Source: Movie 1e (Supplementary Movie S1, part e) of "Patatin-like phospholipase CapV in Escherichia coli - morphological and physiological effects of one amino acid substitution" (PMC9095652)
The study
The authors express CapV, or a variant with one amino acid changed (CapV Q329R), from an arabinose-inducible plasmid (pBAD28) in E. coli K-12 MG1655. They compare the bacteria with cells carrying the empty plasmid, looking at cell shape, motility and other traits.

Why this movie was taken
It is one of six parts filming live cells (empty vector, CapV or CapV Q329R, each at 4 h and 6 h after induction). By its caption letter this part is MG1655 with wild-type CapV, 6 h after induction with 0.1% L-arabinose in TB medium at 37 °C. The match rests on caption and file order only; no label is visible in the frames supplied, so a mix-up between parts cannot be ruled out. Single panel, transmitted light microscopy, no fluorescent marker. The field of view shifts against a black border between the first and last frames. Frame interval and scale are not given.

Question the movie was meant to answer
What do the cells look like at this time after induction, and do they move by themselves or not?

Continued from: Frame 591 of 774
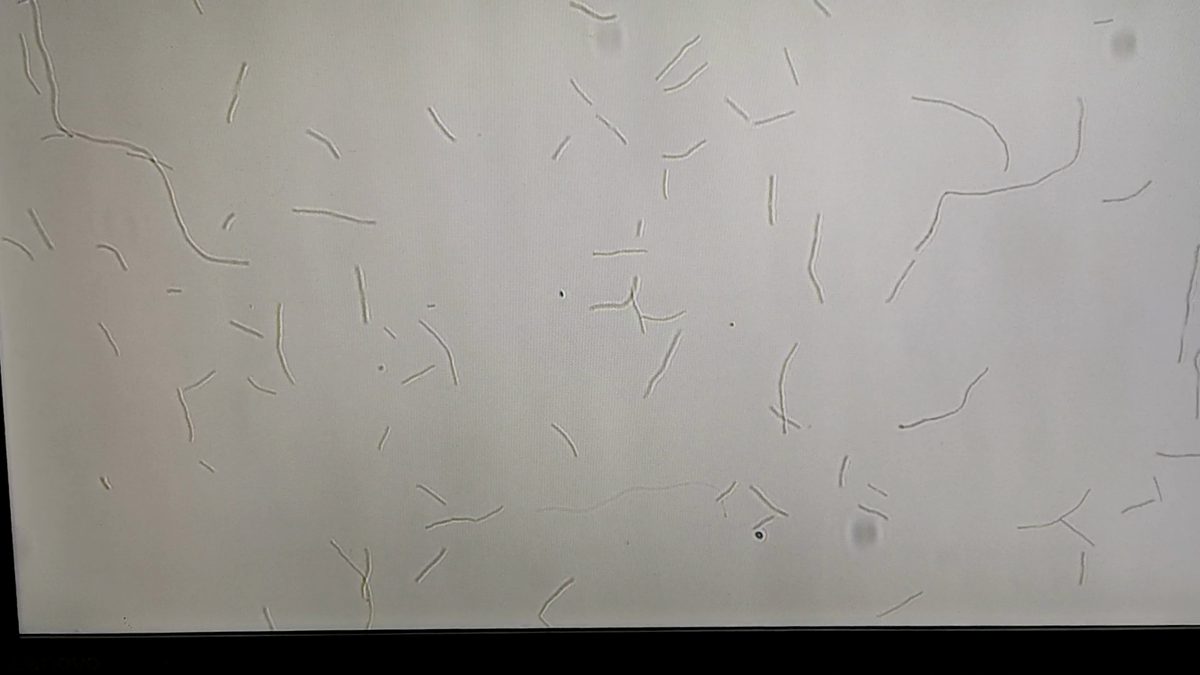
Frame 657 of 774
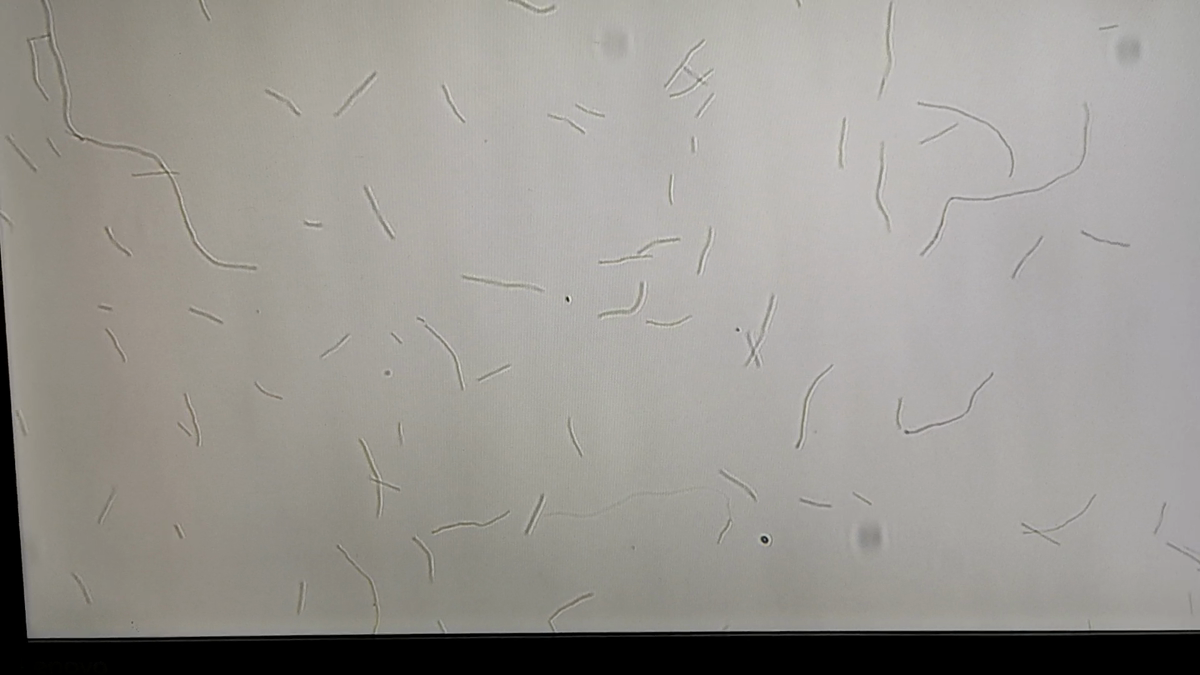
The free cells, filaments included, swim through a current that is now strong enough to show plainly. Several upright mid-length filaments beside the large attached curved ones shift broadside together, so they are partly carried; the shared drift reaches about three fifths of the cells' own axial speed. Once it is allowed for, nearly nine in ten movements again run along the cell's axis, as flagellar thrust predicts. A mid-length filament slides steadily along its axis for about two body lengths, while a rod heads nearly crosswise through its track, and neither deflects. Another filament travels about two lengths away from the long attached one, and its curvature flips and flips back as it goes, so it probably rolls while making good progress. A short rod covers roughly five of its own lengths, while several neighbours stay attached.

A rod lined up with the free end of the other long attached filament departs sideways. This resembles division, but a gap was already visible, so it was probably a passing cell. The two long filaments that met end to end stay in contact. Neither septation nor lysis is evident.

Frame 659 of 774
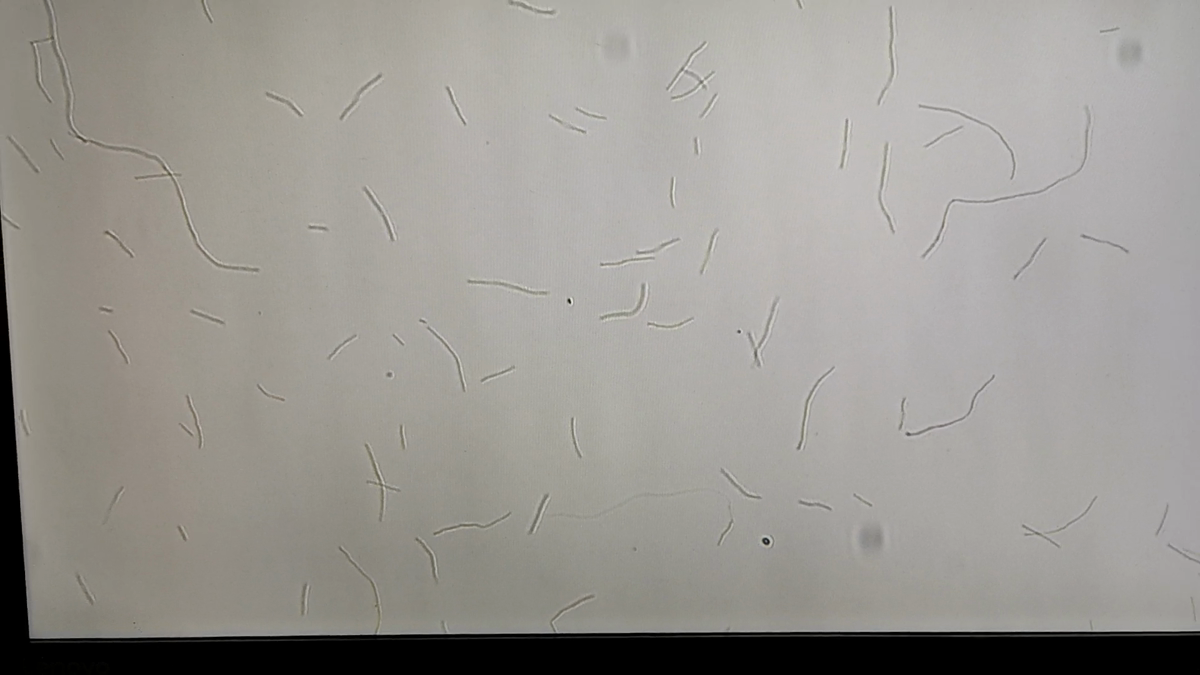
Free cells, including mid-length filaments, are still probably rolling about their long axes much faster than they advance. Over just two frames, two straight rods take on an arch, a curved rod and a gently bent one straighten, and a filament near the upper edge reshapes its waves, while each travels only a small fraction of its length beyond the slight shift of the whole field. The long attached filaments keep their shapes, so this is not image distortion. The cells change out of step, as expected if each body counter-rotates against its own flagella.

One rod adds a view in depth: its blurred end sharpens while its sharp end fades. A bent or tilted body that rolls or wobbles would carry its ends through focus this way, although simple tilting could look the same.

A crossed pair becomes a V as one filament shifts along the other, again contact rather than branching. Neither septation nor lysis is evident.

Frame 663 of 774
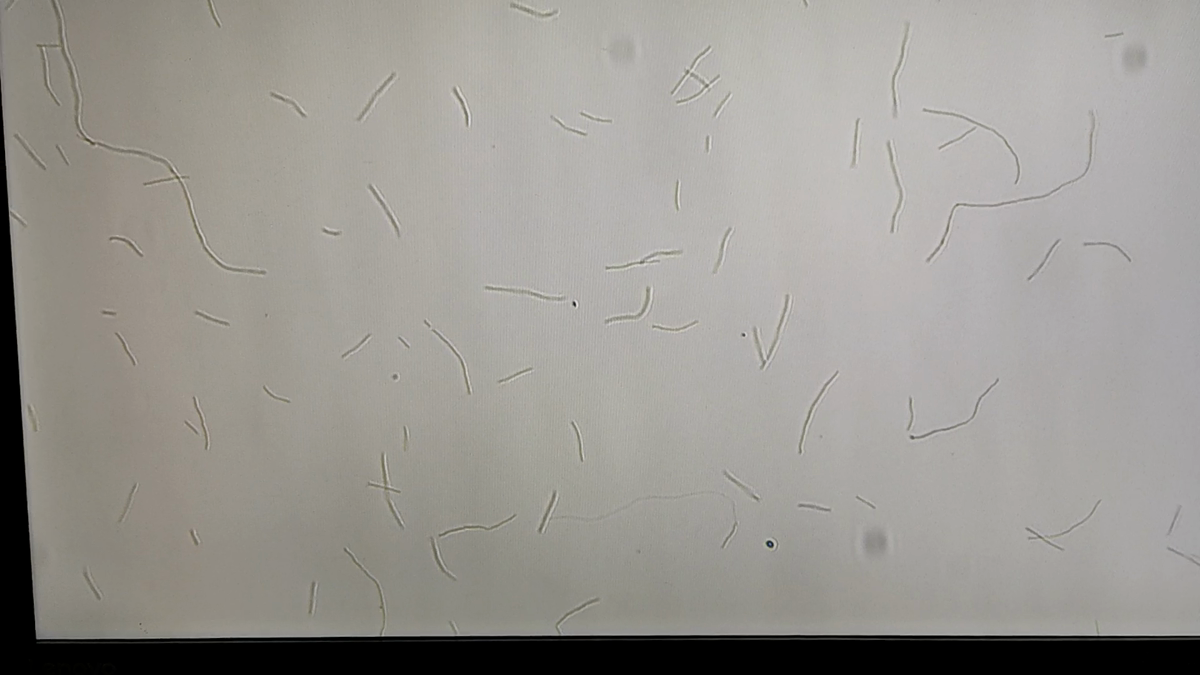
Free cells are swimming within a shared current while their bodies keep rolling. The current still moves cells of all orientations the same way, at more than half of their own axial speed, so two mid-length filaments, one lying across a rod and one beside a wavy filament, slide partly sideways. Flagella push along the cell axis, so this broadside part is drift. It does not explain the rest: with the drift allowed for, most cells move lengthwise, and in conflicting directions, including a filament near the upper edge that travels nearly across the current.

Rolling is clearer: beside the attached curved filaments, a bent filament straightens and then bends to the opposite side with little net travel, as expected from a half turn passing through its edge-on view. Elsewhere an arch appears and then persists, a short rod curves, and another bent cell straightens, so turning is neither synchronous nor regular.

The sideways-carried filament meets the wavy one at an elbow, which is contact rather than branching. Neither septation nor lysis is evident.

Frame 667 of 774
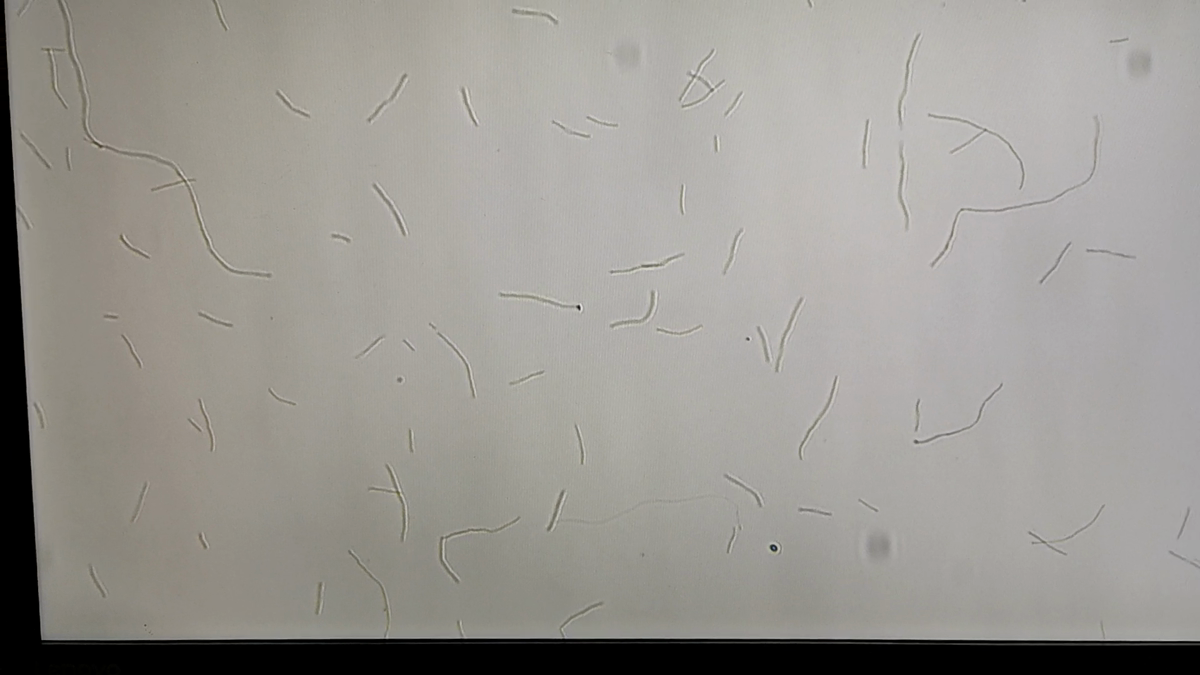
Working flagella are probably still rolling many free cells, and the bends now turn over completely. Below the long attached filament, the arched rod flattens and then bows the other way, and a second rod beyond that filament also reverses its bend; each travels only a small part of its length. This is what a bent body would show after about half a turn within four frames. Elsewhere an arched cell becomes almost straight while a straight rod becomes wavy, so the cells again turn out of step.

The shared drift persists: short rods and filaments in several orientations move similar distances the same way past attached specks. A mid-length filament departs from it, sliding lengthwise across a nearly stationary rod as its curvature changes, so it probably adds its own thrust.

The V opens as its longer arm moves sideways, again contact rather than branching. Two separate filaments come nearly end to end, and an overlapping pair briefly resembles one longer cell. Neither septation nor lysis is evident.

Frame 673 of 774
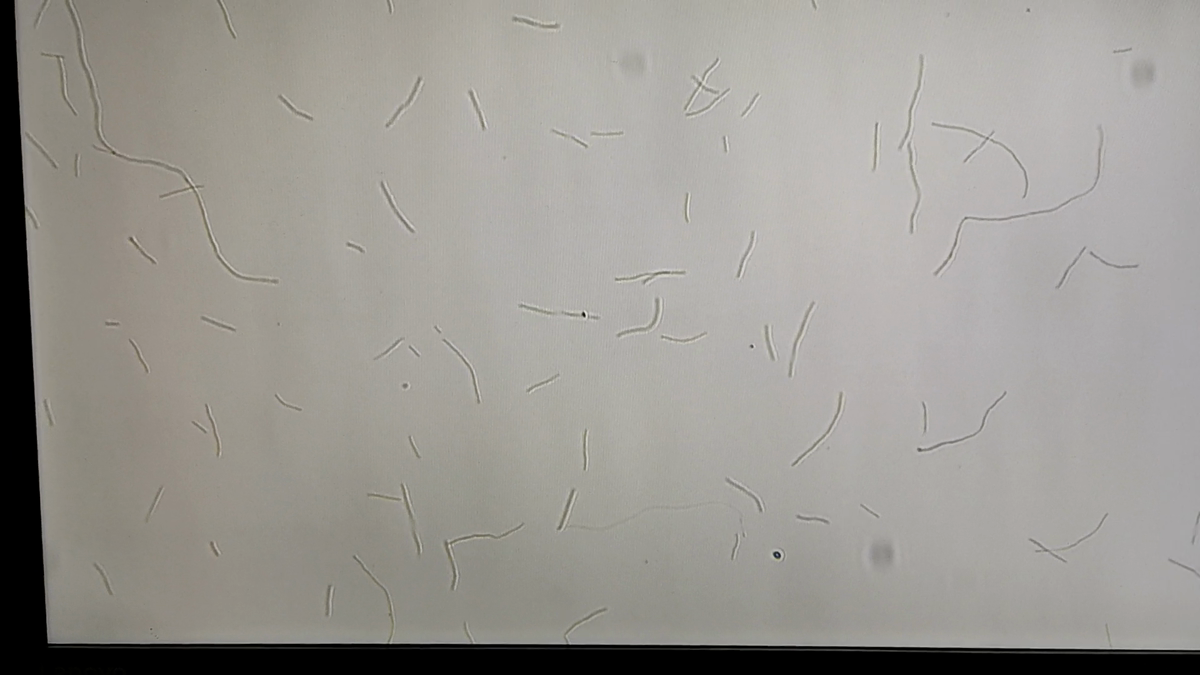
Working flagella probably keep these bent cells rolling, and the hooked rod below the long attached filament shows it especially clearly. Its hook first becomes more pronounced and stays that way. Then, between neighbouring frames, the rod looks almost straight with a dark spot at the formerly hooked end. A rigid bend would do this as it turns into the line of sight, so the rod need not be flexing. Other free filaments also change curvature while the long attached one holds its shape.

Shared drift remains clear: short rods in several orientations move alike. A filament slides lengthwise past a stationary speck, but in the drift direction, so its travel alone does not prove thrust. Better evidence comes from the end-to-end pair near the upper edge: the two filaments advance toward each other, each along its own axis, until their ends lie side by side. A current uniform at one depth cannot push them head-on, so at least one is probably swimming. This sliding also confirms two separate cells.

The overlapping pair begins to part, again as separate cells. Neither septation nor lysis is evident.

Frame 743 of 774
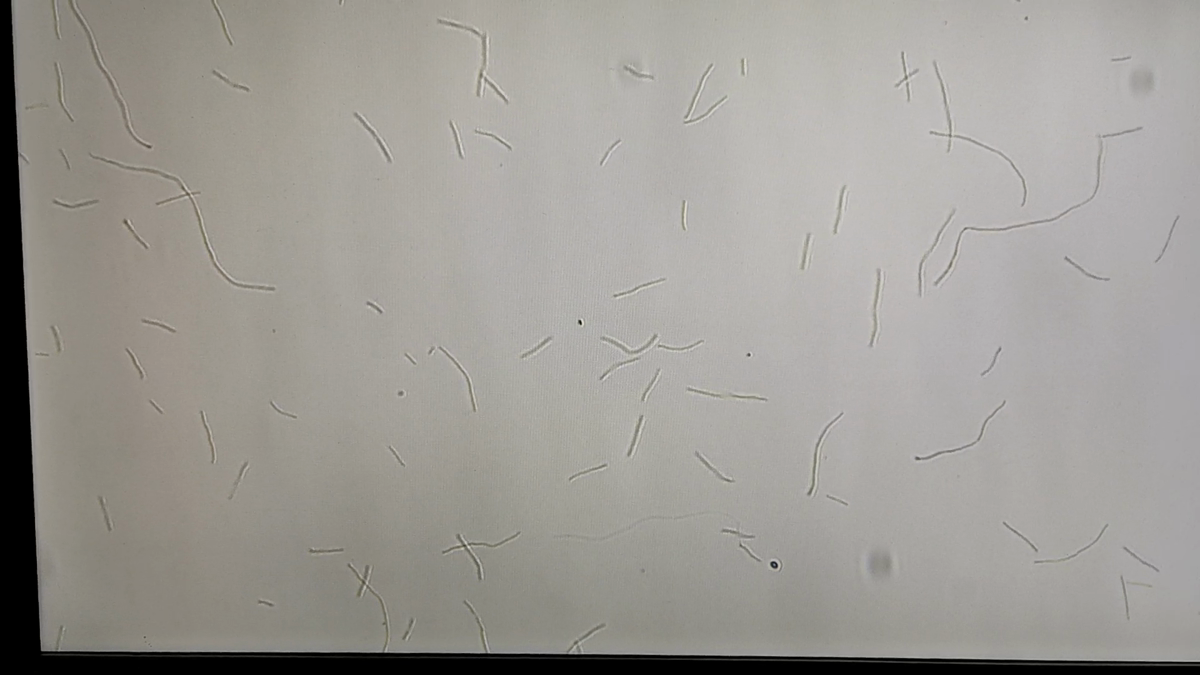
The end-to-end filaments have come apart, as expected of two cells. The upper one swings its free end across and clear of the lower one, which stays put. Since this second filament had entered from the field edge before touching, this is lost contact rather than division.

Flagella probably drive a short rod near that lower filament. It follows a curved path while its body turns gradually through about half a turn, then slows. E. coli are known to swim in curves near surfaces, though shear could also rotate a small rod.

Drift persists: several central cells shift the same way, including a filament carried mainly broadside. Against it, a mid-length filament advances about one body length along its own axis, while another glides more than two lengths from the attached speck. Flow and swimming therefore probably act together.

New crosses form where moving rods pass over stationary filaments. Neither septation nor lysis is evident.

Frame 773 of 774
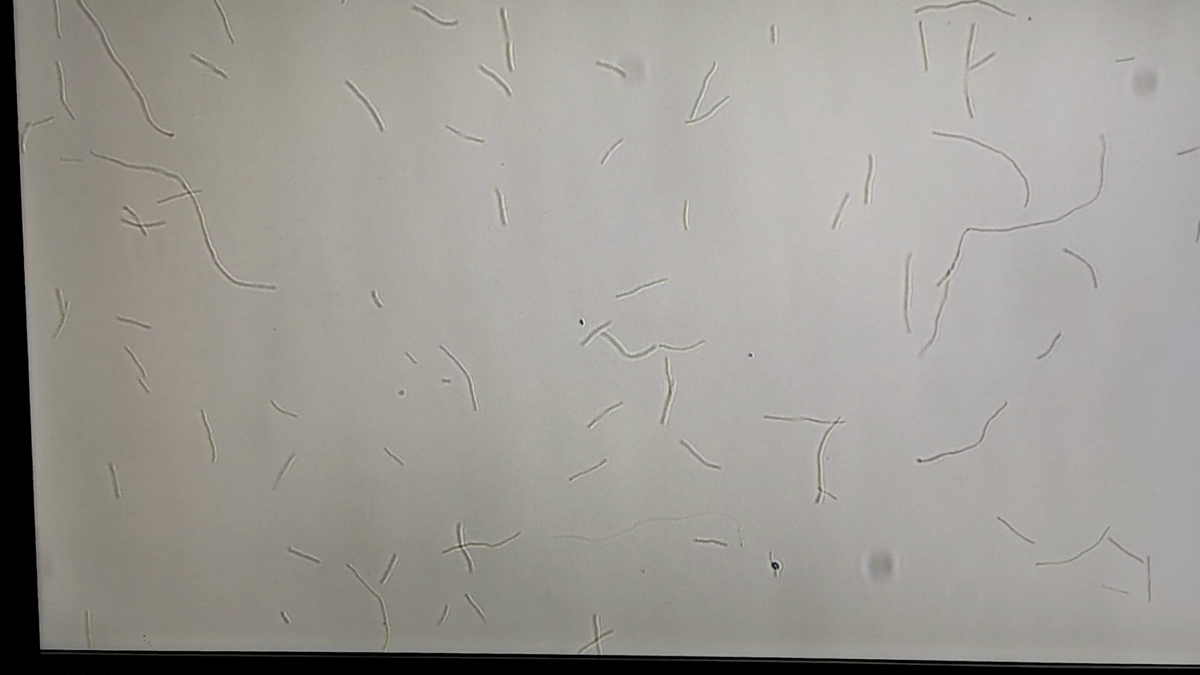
Flagella probably still turn and push free cells as the movie ends, against a background of drift. Beside the long attached filament, a bent rod changes shape repeatedly with little travel, and a dark spot at its tip fades and returns, as expected when a rigid bend rolls through the line of sight. A wavier rod advances about one and a half body lengths and slides across it, reshaping as it goes.

Elsewhere a filament drifts largely broadside while its neighbour slides lengthwise on a course well over a right angle away, so one current cannot carry both. Another advances about one length to form a T with an attached filament. The rod at the end of the other long filament departs, again showing contact rather than branching.

Overall, elongated rods and filaments coexist, many are very probably motile, and no division or lysis is evident. What causes the filamentation remains open: rods in the file listed as empty vector at 6 h are over three times shorter, but the listing itself is unreliable, so this part's identity is unconfirmed.

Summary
E. coli elongates, divides at midcell and swims by rotating flagella; extra length builds up when division lags behind elongation. Here arabinose should be driving CapV, a phospholipase expected to be largely inactive without its nucleotide signal. From frame 1 most cells are already elongated: the typical cell is over three times as long as rods in the file listed as empty vector at 6 h, at similar apparent width, and a few filaments are far longer. Division had therefore been delayed in most cells before filming.

The longest original filaments stayed attached throughout. Free cells moved along their own axes in conflicting directions from the first interval (frames 1–99) to the end. A slower shared drift was present throughout: it was weakest around frames 197–295, swung round by more than a right angle, and was strongest around 591–673, when several filaments slid visibly broadside. The kinked filament followed it passively (1–295). Bends kept flipping in moving cells and almost never in attached ones, probably because bodies rolled against turning flagella. Apparent branches repeatedly separated. A second filament came in from the field edge, touched the end of an attached one (523–569) and left it again after about 673. I saw no convincing growth, division or lysis. Real times are unknown.

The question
The movie answers partly. Cells are mostly elongated, straight to gently curved rods of very uneven length, with some very long filaments (frames 1, 493, 773). Many free cells, including mid-length filaments, very probably move by themselves. With the drift removed, more than four in five movements lie within 30° of the cell's axis, against about one in three by chance; neighbours pass head-on (389–437, 667–673); and bends turn over within a few frames (377–389, 491–493, 663–667). About a fifth of tracked cells hardly move, and drift adds sideways travel, so not all movement is swimming. Clear tumbles are rare or absent. Flagella are unseen and true speeds cannot be given. Whether wild-type CapV causes the filamentation is not settled, because the listing is unreliable: the files listed as parts a and b are fluorescence sequences, the one listed as Q329R at 4 h shows only short rods, and the one listed as Q329R at 6 h shows even longer filaments than here. This movie could be a Q329R part.

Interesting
Length and motility seem partly uncoupled. Filaments two to several times longer than the shorter rods advance along their axes at least as fast as those rods, and about as fast per frame as moving cells in the file listed as empty vector. Delayed division therefore need not abolish flagellar function. I am fairly confident; matched frame rates, a fluorescent flagellar stain and a paralysed motA mutant would test it.

Cell length varies widely under one inducer dose. Uneven pBAD expression or plasmid copy number could make some cells filament more than others. The variation is clear, its cause a guess. Fluorescently tagged CapV, with FtsZ and DNA markers, could relate expression to length and show whether long cells lack division rings.

One very faint long filament keeps its place and outline throughout (frames 1–773). It may be an emptied envelope, which would mean some filaments die, but a defocused cell or debris is possible. Confidence is low. A focus series, membrane dye and propidium iodide with a DNA stain would distinguish these.

